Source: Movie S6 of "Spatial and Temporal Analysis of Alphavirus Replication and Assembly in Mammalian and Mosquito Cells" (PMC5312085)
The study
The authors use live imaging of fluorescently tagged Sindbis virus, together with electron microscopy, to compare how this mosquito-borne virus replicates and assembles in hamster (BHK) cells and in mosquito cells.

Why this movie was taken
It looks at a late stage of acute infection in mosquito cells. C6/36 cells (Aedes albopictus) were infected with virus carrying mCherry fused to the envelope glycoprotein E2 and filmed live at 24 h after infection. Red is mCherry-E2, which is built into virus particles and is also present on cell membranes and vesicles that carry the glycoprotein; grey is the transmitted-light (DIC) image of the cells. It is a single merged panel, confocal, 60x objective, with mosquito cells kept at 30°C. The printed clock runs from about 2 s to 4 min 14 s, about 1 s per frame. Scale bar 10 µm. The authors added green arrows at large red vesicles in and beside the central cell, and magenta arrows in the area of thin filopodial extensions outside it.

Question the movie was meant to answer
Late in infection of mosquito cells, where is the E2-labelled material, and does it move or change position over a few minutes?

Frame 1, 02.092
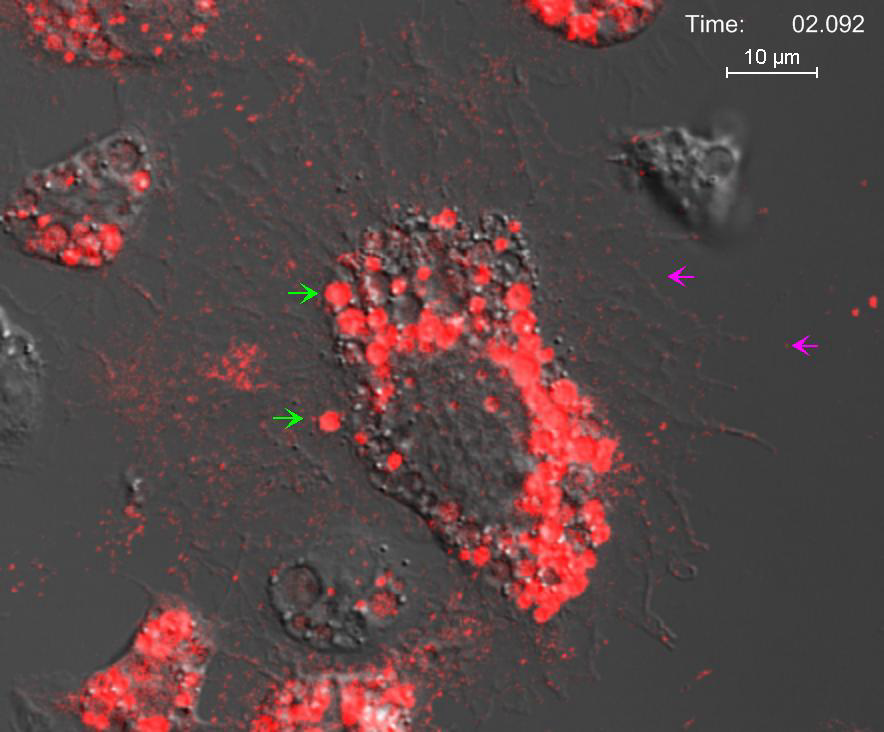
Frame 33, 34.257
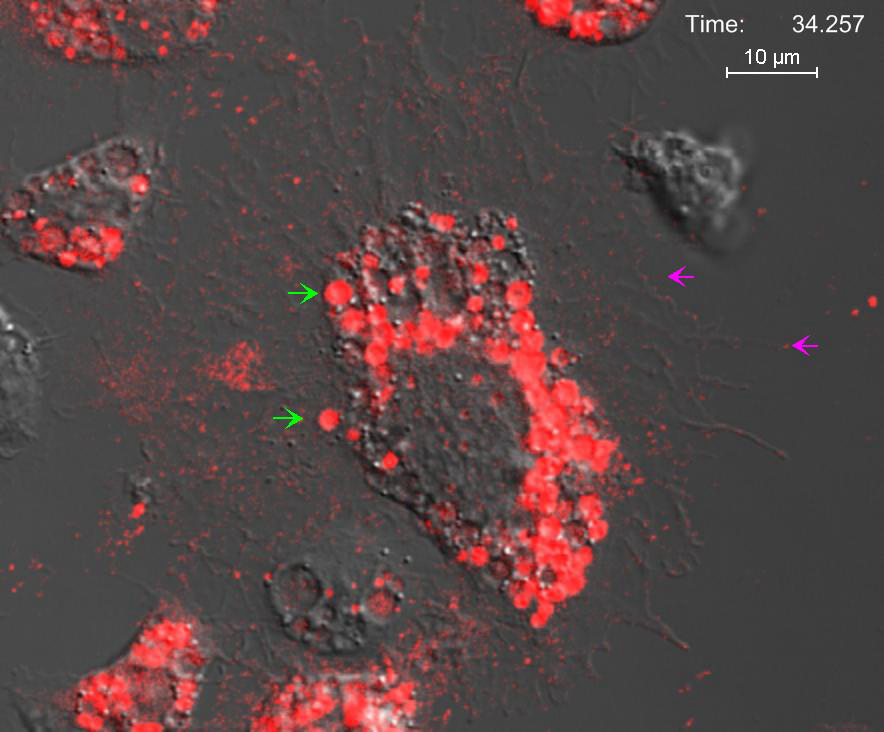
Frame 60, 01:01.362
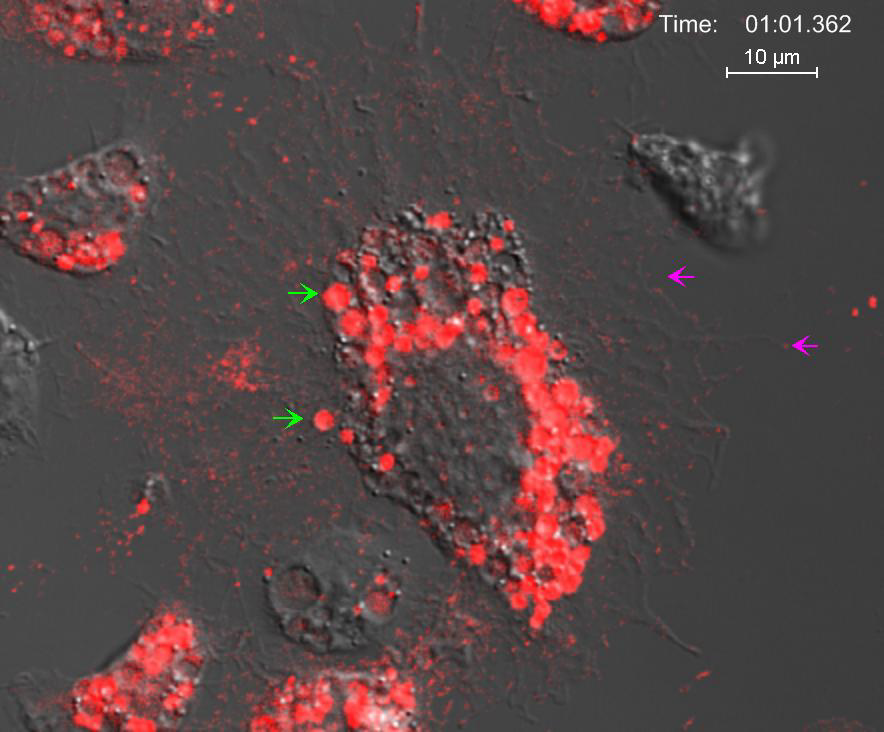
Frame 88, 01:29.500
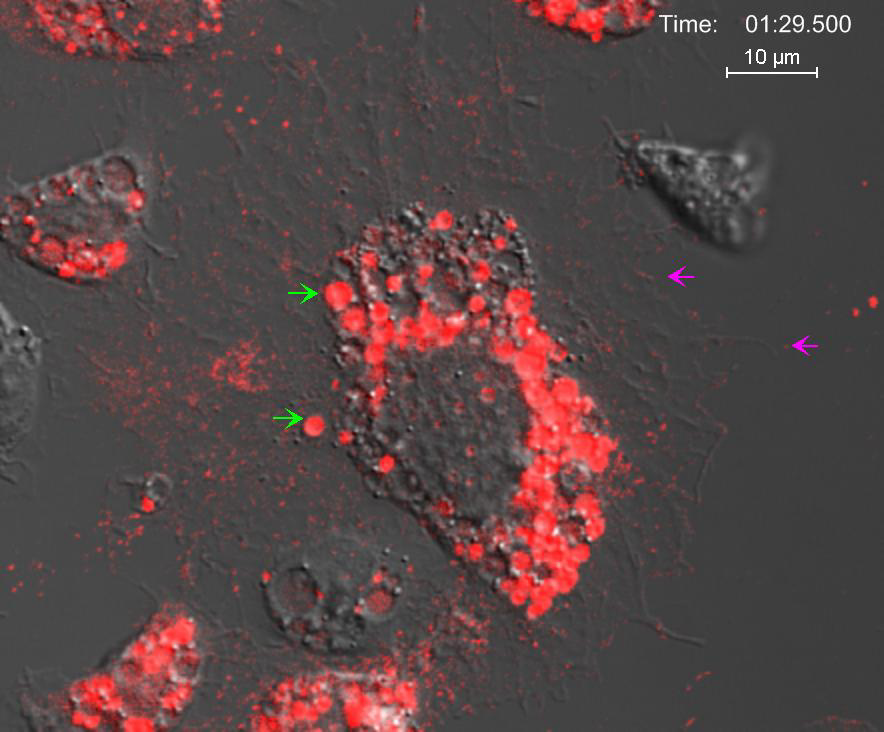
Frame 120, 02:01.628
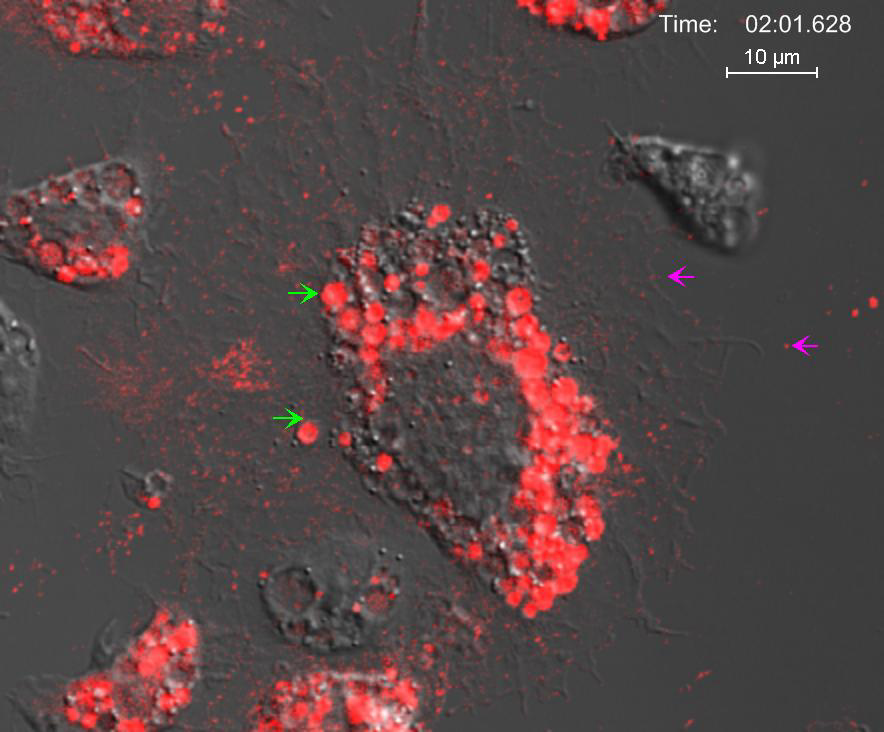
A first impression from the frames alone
A small E2-tagged body moves toward the central cell while the outlier moves away from it. Seen: an irregular small body starts with E2 spots along it. It moves about 2.5–3 µm toward the central cell, mostly in the first half, and later looks like a round DIC vesicle with an E2 spot on its lower side. The notes do not mention it. Its motion is roughly opposite to the outlier's, so the gap between them shrinks by several micrometres. The fixed puncta patch nearby does not follow. Inference: it could be a vesicle in the skirt carried by retrograde flow, a cell fragment or vesicle on the surface being pulled in, or a retraction remnant. Movement of E2-bearing material toward a cell is relevant to whether internal stores are partly endocytosed.

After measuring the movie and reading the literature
Folding membrane with viral protein moves inward
In one event in one movie, a small bright clump of viral envelope protein at the thin edge of an infected mosquito cell moves about 3 micrometres inward, beside a membrane-like outline that spreads, rounds up and crumples over four minutes.

This rests on one event in one movie. The tests that would decide its cause (z-stack, membrane dye, actin label, fluid tracer) do not exist for it, so cause and uptake are untested.

Seen: a small body with an E2 spot moves toward the central cell, as the first reader said. The spot travels 2.9 µm, mostly in the first two minutes, with jitter near 0.05 µm per frame and steady brightness. Red patches nearby stay within 0.11 µm. The approach stops after about three minutes and the path is 4.5 µm long, so it is not steady transport. The gap to the arrowed outlier shrinks from 23.9 to 16.2 µm, but the central cell also shifts left, and nothing ties the two movements together.

Also seen, and partly missed by the first reader: the body changes shape. It begins as an irregular knot at the edge of the thin skirt. A curved sheet rises on its inner side, two sheets extend on its outer side, meet at a corner and round into a two-chambered ring, which crumples. Its outline grows from 8.5 to about 20 µm², against at most 3.4 in control boxes. Sharpness rises in the body and also in one control box, so a small height or focus change may contribute. A red tether to outer puncta parts at about frame 86 and those puncta stay.

Inferred (about 55%): a membrane fold at a margin that pulls back locally, with E2-bearing material beside it. A DIC ridge above the body moves in with it and stops, and the interior skirt does not flow steadily inward. Against this, red puncta at the same margin hardly move. A surface fragment dragged inward is the main rival (20%). Completed uptake is less likely (12%): the bright spot stays outside the rings and no vesicle leaves.

The inward travel repeats in 0 of 3 other movies. Movie S2 has one E2-coated tip that folds into a rounded loop, a look-alike in shape only; ring bodies in S5 and S7 barely move.

The source paper uses this movie for outward release. Fig 7K includes the body unmarked, and the text read does not mention it. Its model already has E2 vesicles taken in from the plasma membrane. The nearest opened paper describes ruffles that collide and round up, or collapse unsealed, in macrophages. What is left as new is one instance in an infected mosquito cell.

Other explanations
(1) Live or dead cell fragment, or debris on the surface, dragged inward: 20%. For: isolated, bright spot of steady intensity; the red puncta around it do not follow. Against: it spreads sheets and changes shape.
(2) Completed macropinocytosis of surface E2: 12%. For: sheets meet and round to a ring; published macropinosomes form by ruffle collision (PMC8355319). Against: the bright spot stays outside the rings throughout (faint red specks in one ring); no vesicle leaves; the ring crumples; rounded folds can collapse unsealed.
(3) Pre-existing internal vesicle carried by bulk retrograde flow: 6%. For: the direction is inward. Against: interior skirt is near zero or weakly outward near the outlier and the ring appears during the movie.
(4) Focus change, tilt or drift alone: 4%. For: sharpness also rises in one control skirt box. Against: 2.9 µm lateral travel with fixed patches within 0.11 µm.
(5) Other or mixed causes: 3%.
Separately, a causal link with the outlier's opposite movement is not supported: time courses differ and part of the outlier's motion is central-cell drift.

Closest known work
Nearest opened paper: PMC8355319 (passages). Ruffles collide, curve and round into macropinosomes, and unsealed spheres can collapse back. Same: shape sequence. Differs: macrophages, 3D imaging, no virus. Left as new: only one instance of a similar-looking fold beside E2 material in a late-infected mosquito cell.
PMC6730948 (opened, passages): chikungunya entry by macropinocytosis in human muscle cells; C6/36 used for susceptibility in the passages read. Differs: entry, inhibitors.
PMC4690852 (opened, passages): same mCherry-E2 tag in BHK cells; budding at filopodia. Differs: outward release.
Abstract only: PMC2518865, HPV16 pseudoviruses move directionally along filopodia and retraction fibres; PMC2535565, fast flow in lamellipodium, slow in lamellum; PMC5962816, macropinocytosis imaged in Drosophila embryos.

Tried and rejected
Stage drift, spliced frames and spot exchange: tested, rejected. Bulk skirt flow: tested by block matching and kymographs, not supported; the same matching recovers the outlier's motion (−1.1 µm/min), though several interior DIC windows matched poorly. Margin-wide retraction: only partly supported, because DIC windows move but red puncta hardly do. Temporal variance map: one clear isolated hot spot in the skirt, this one; two fainter spots were not followed. First drift run failed for memory. Ring bodies in SM2, SM5 and SM7 were viewed, not tracked. All 40 calls are used, so no further test was run after the review.

